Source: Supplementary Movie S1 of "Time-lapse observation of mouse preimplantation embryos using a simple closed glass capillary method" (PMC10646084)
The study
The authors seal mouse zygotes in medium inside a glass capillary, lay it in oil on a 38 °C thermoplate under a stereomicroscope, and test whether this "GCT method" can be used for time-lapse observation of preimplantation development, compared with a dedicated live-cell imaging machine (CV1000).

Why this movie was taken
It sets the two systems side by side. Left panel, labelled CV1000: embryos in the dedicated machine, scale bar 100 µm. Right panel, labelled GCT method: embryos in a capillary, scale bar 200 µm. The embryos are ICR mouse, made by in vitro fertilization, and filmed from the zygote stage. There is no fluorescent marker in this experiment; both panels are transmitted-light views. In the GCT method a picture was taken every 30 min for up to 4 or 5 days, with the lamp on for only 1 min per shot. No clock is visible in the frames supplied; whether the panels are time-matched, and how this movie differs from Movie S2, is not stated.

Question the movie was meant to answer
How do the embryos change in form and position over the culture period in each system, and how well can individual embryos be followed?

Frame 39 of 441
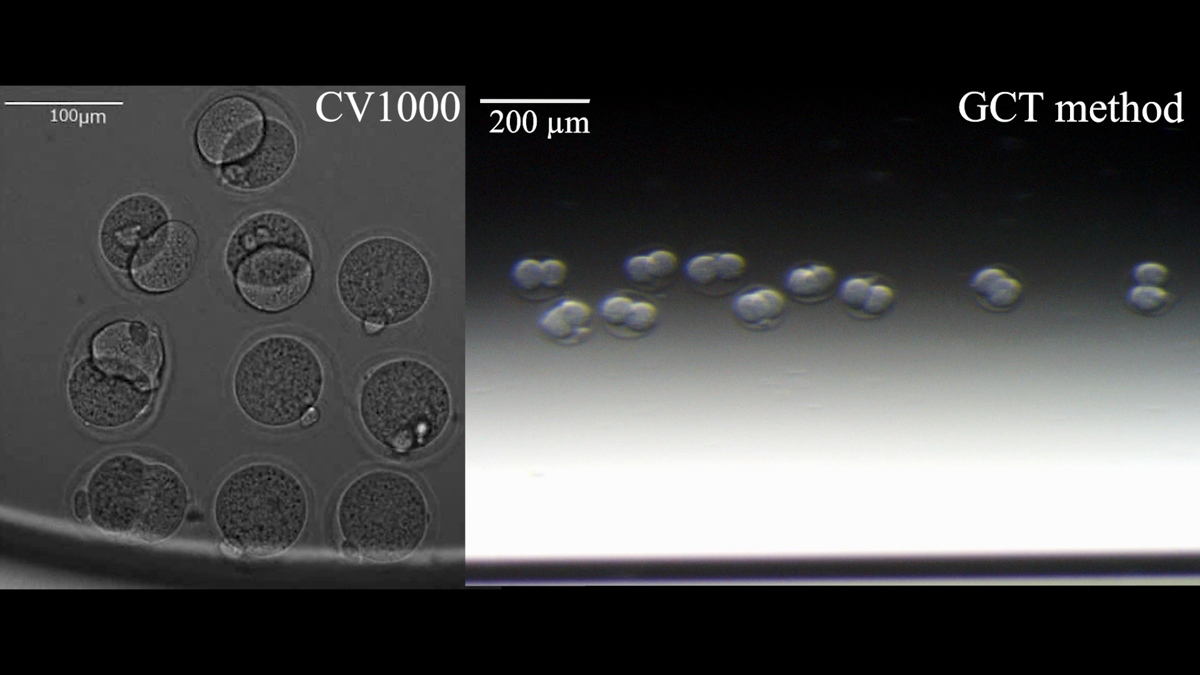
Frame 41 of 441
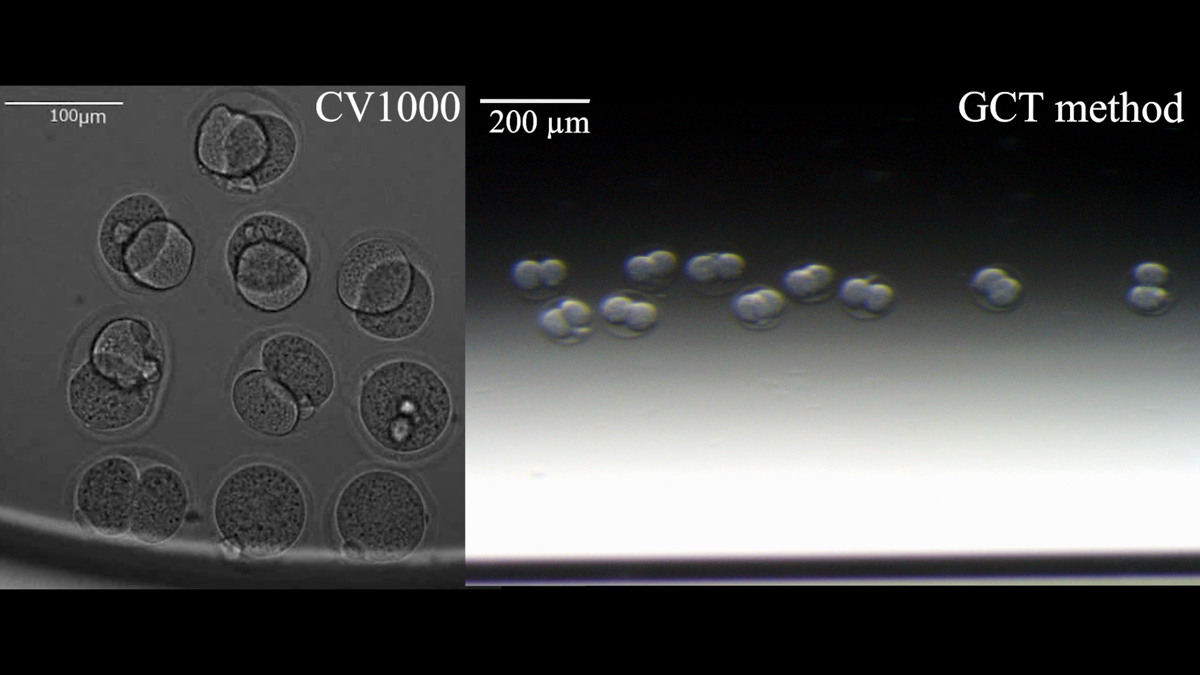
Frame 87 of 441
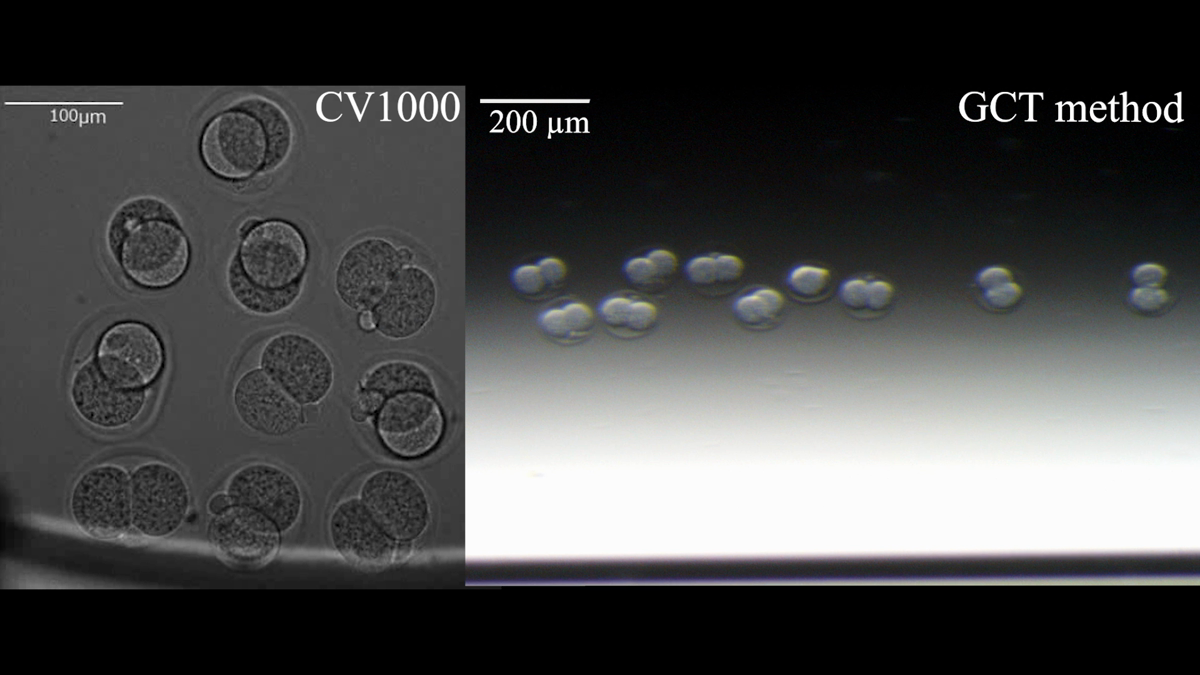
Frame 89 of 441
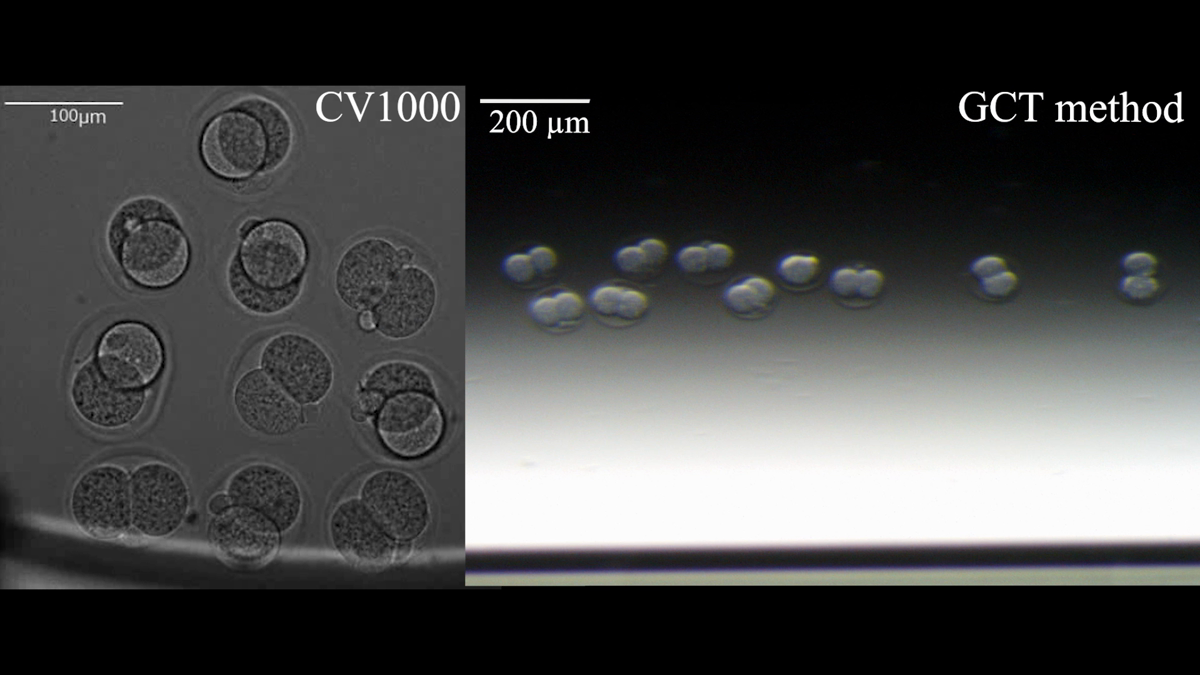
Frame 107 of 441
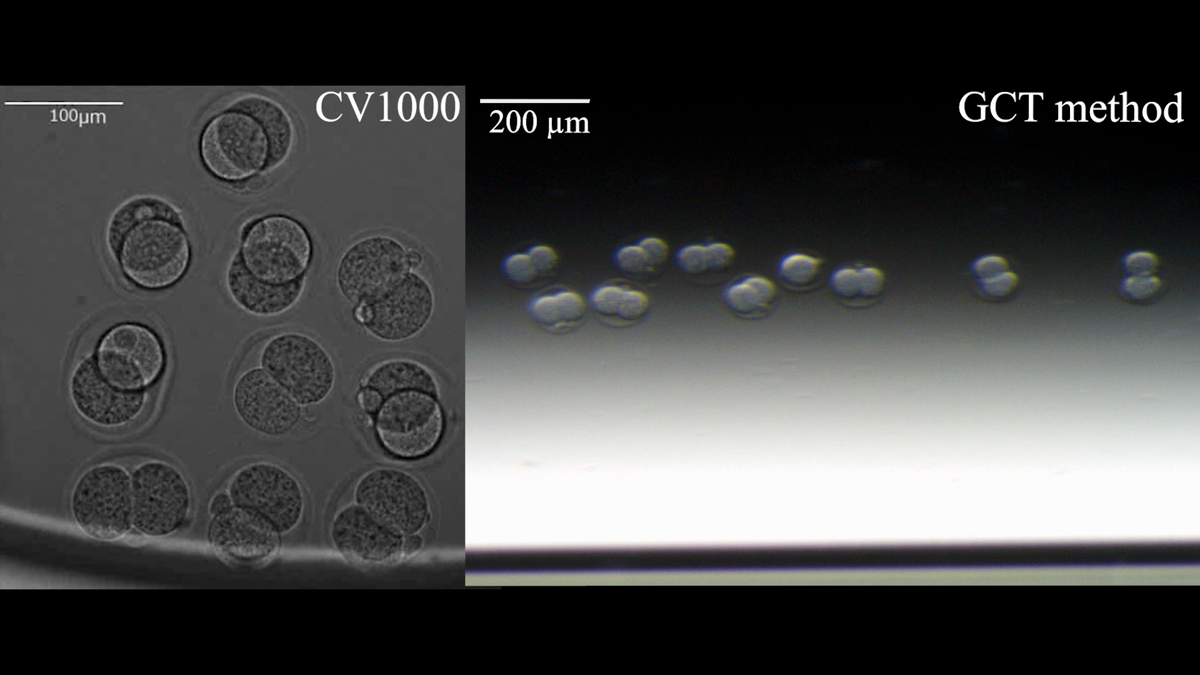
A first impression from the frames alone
One of the last embryos to cleave becomes the first to compact and cavitate. Frames: this embryo is still one cell at 41 and two-celled by 51. By 214 it has many small blastomeres, by 227-239 it is the smoothest mass, and by 331-340 it has the leading cavity. It therefore overtakes embryos that cleaved before it. Inference: its later cycles were shorter, or compaction and cavitation are timed partly independently of the first division. Its late first cleavage may reflect late fertilization in an otherwise competent egg, which would distinguish harmless delay from the delay of its lagging neighbours.

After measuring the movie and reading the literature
Late-starting mouse embryo finishes first among ten
One of ten filmed mouse embryos was among the last three to make its first division yet was the first to smooth into a ball and form a fluid cavity, mainly because its next two cell cycles were short, which fits ordinary embryo-to-embryo variation.

What cannot be settled comes first: fertilization was not filmed, and there is no sex, ploidy or nuclear marker, so the cause is untested. Scores were unblinded, and the CV1000 interval is inferred.

The first reader noticed a bottom-middle embryo that divided late but then led. I followed all ten CV1000 embryos on every distinct image. After removal of repeated images, both panels hold 177 shots, consistent with one per half hour given the paper's mean stage times.

In 1 of 10 embryos the rank exchange is there. All first divisions fall within about two hours; this embryo is among the last three, strictly last by one shot or tied, depending on whether the furrow counts. Its lag behind the others' mean is 0.8-1.3 h. By the second division it is mid-pack; it is first to finish the third; it smooths into a morula about 1.5 h before the next, and shows a distinct cavity about 3.5 h before the next. It stays in place, so a swap is unlikely.

The lead comes mostly from cycles two and three (21.0 and 10.5 h against means of 22.8 and 13.9), though each is within a shot of the next fastest embryo. Its interval from the end of third cleavage to cavity is short but not the shortest, and its interval to compaction is not short. Thus shorter cycles are supported, while a division-independent timer is not needed: among the ten, compaction and cavitation follow the end of third cleavage (rho 0.95, 0.92). Late fertilization stays open; pronuclei were already present and too faint to time well.

Several measurements do not help. Image-change peaks do not place the embryo last at first cleavage, and an automatic cavity index supports it only weakly, with one false onset. The GCT panel does not repeat it: 0 of 10, the last to cleave cavitating third. Movie S2 was not scored.

Chance could give this. Published fertilized mouse embryos show weak correlation between successive cycles. At correlations of 0.3-0.6, 5-15% of simulated ten-embryo batches contain such a case; at 0.7, near what the other nine show, 2.5%. It was also picked after the event. Sex is one candidate, since the earliest third-cleaving mouse IVF embryos are mostly male, but this embryo's estimated time falls in that study's intermediate group.

The paper gives only population times, in Fig. 4d and Table S5. The observation is real and unreported in what I read, but it is one ordinary instance of known variation.

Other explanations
1. Late fertilization or late pronuclear stage in a competent egg: about 30% as a contributor, untested. For: a delay confined to the first cycle; BM's pronuclei seem to fade around shots 13-14 vs 11-12 in T, BR at about 14 (by eye, faint). Against: pronuclei are already present at the first shot; fertilization was not filmed; an offset alone would not shorten later cycles.
2. Male sex: about 30% as a contributor, untested. For: 44 of 49 earliest third-cleaving mouse IVF embryos were male (PMC7812486). Against: BM's third cleavage is at roughly 50 h after IVF (inferred), which is that paper's intermediate group (61% male), in another strain and medium.
3. Compaction and cavitation timed independently of division: about 7%. For: BM's interval from start of third cleavage to cavity is the shortest (24.0 h, others 25-31). Against: from the end of third cleavage it is not the shortest (22.5, others 21.5-28); BM's cleavage-to-compaction interval is not short; both events track the end of third cleavage. True cell number was not counted.
4. Scoring error: about 5% for the cavity lead (7 shots), but substantial for 'strictly last', which is a tie under the furrow criterion, and about 17% for first at compaction.
5. Well-edge position or optics: about 5%. BL and BR lie along the same edge and BR was among the slowest.
6. Identity swap or splice: not seen; repeats every 49 images affect all embryos equally.

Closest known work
Nearest opened: PMC3329427 (passages): bright-field plus H2B-GFP time-lapse of ICSI and cloned mouse embryos. Same: per-embryo cycle lengths, weak correlation between successive cycles; in clones a longer second cycle goes with a faster third. Differs: that compensation is in clones, not ICSI controls, and in cycles two and three; no last-to-first embryo in the passages read. Left as new: one described individual that changes rank from last three to first cavitator, and nothing about cause.
PMC7812486 (opened): earliest third-cleaving mouse IVF embryos are 90% male and early cavitators mostly male. Same: later-cycle pace varies and is linked to early blastocoel. Differs: groups by sex, first-cleavage rank not linked.
PMC4294863 (passages): human embryos; relative intervals predict blastocysts better than absolute times. Different species and outcome; it also finds early t2 favourable, against reading late cleavage as neutral.
PMC4518491 (abstract only): ICR mice, early first cleavage goes with better viability; BM is an individual exception in timing, viability untested.
PMC7365527 (abstract only): human cleavage and blastulation times against grade.

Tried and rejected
Identity swap and splices: not seen. Automatic cavity index: weak, false early onset in BR, none for four embryos. Change-trace peaks: agree for later BM divisions, do not show BM last at first cleavage. Pronuclear timing as a test of late fertilization: too faint. Well-edge effect: BR on the same edge is slow. S2 repeat: sampled, not scored. GCT panel scored coarsely, cavity on every second shot: no repeat. Corrections to my first version: it said six of nine embryos cleaved 1-3 shots earlier (the scores give seven, plus two at 4 shots), and that BM was fast at every later step (it was not; see measurements against). The reader's coarse frames 41 and 51 hide how small the first-cleavage spread is.

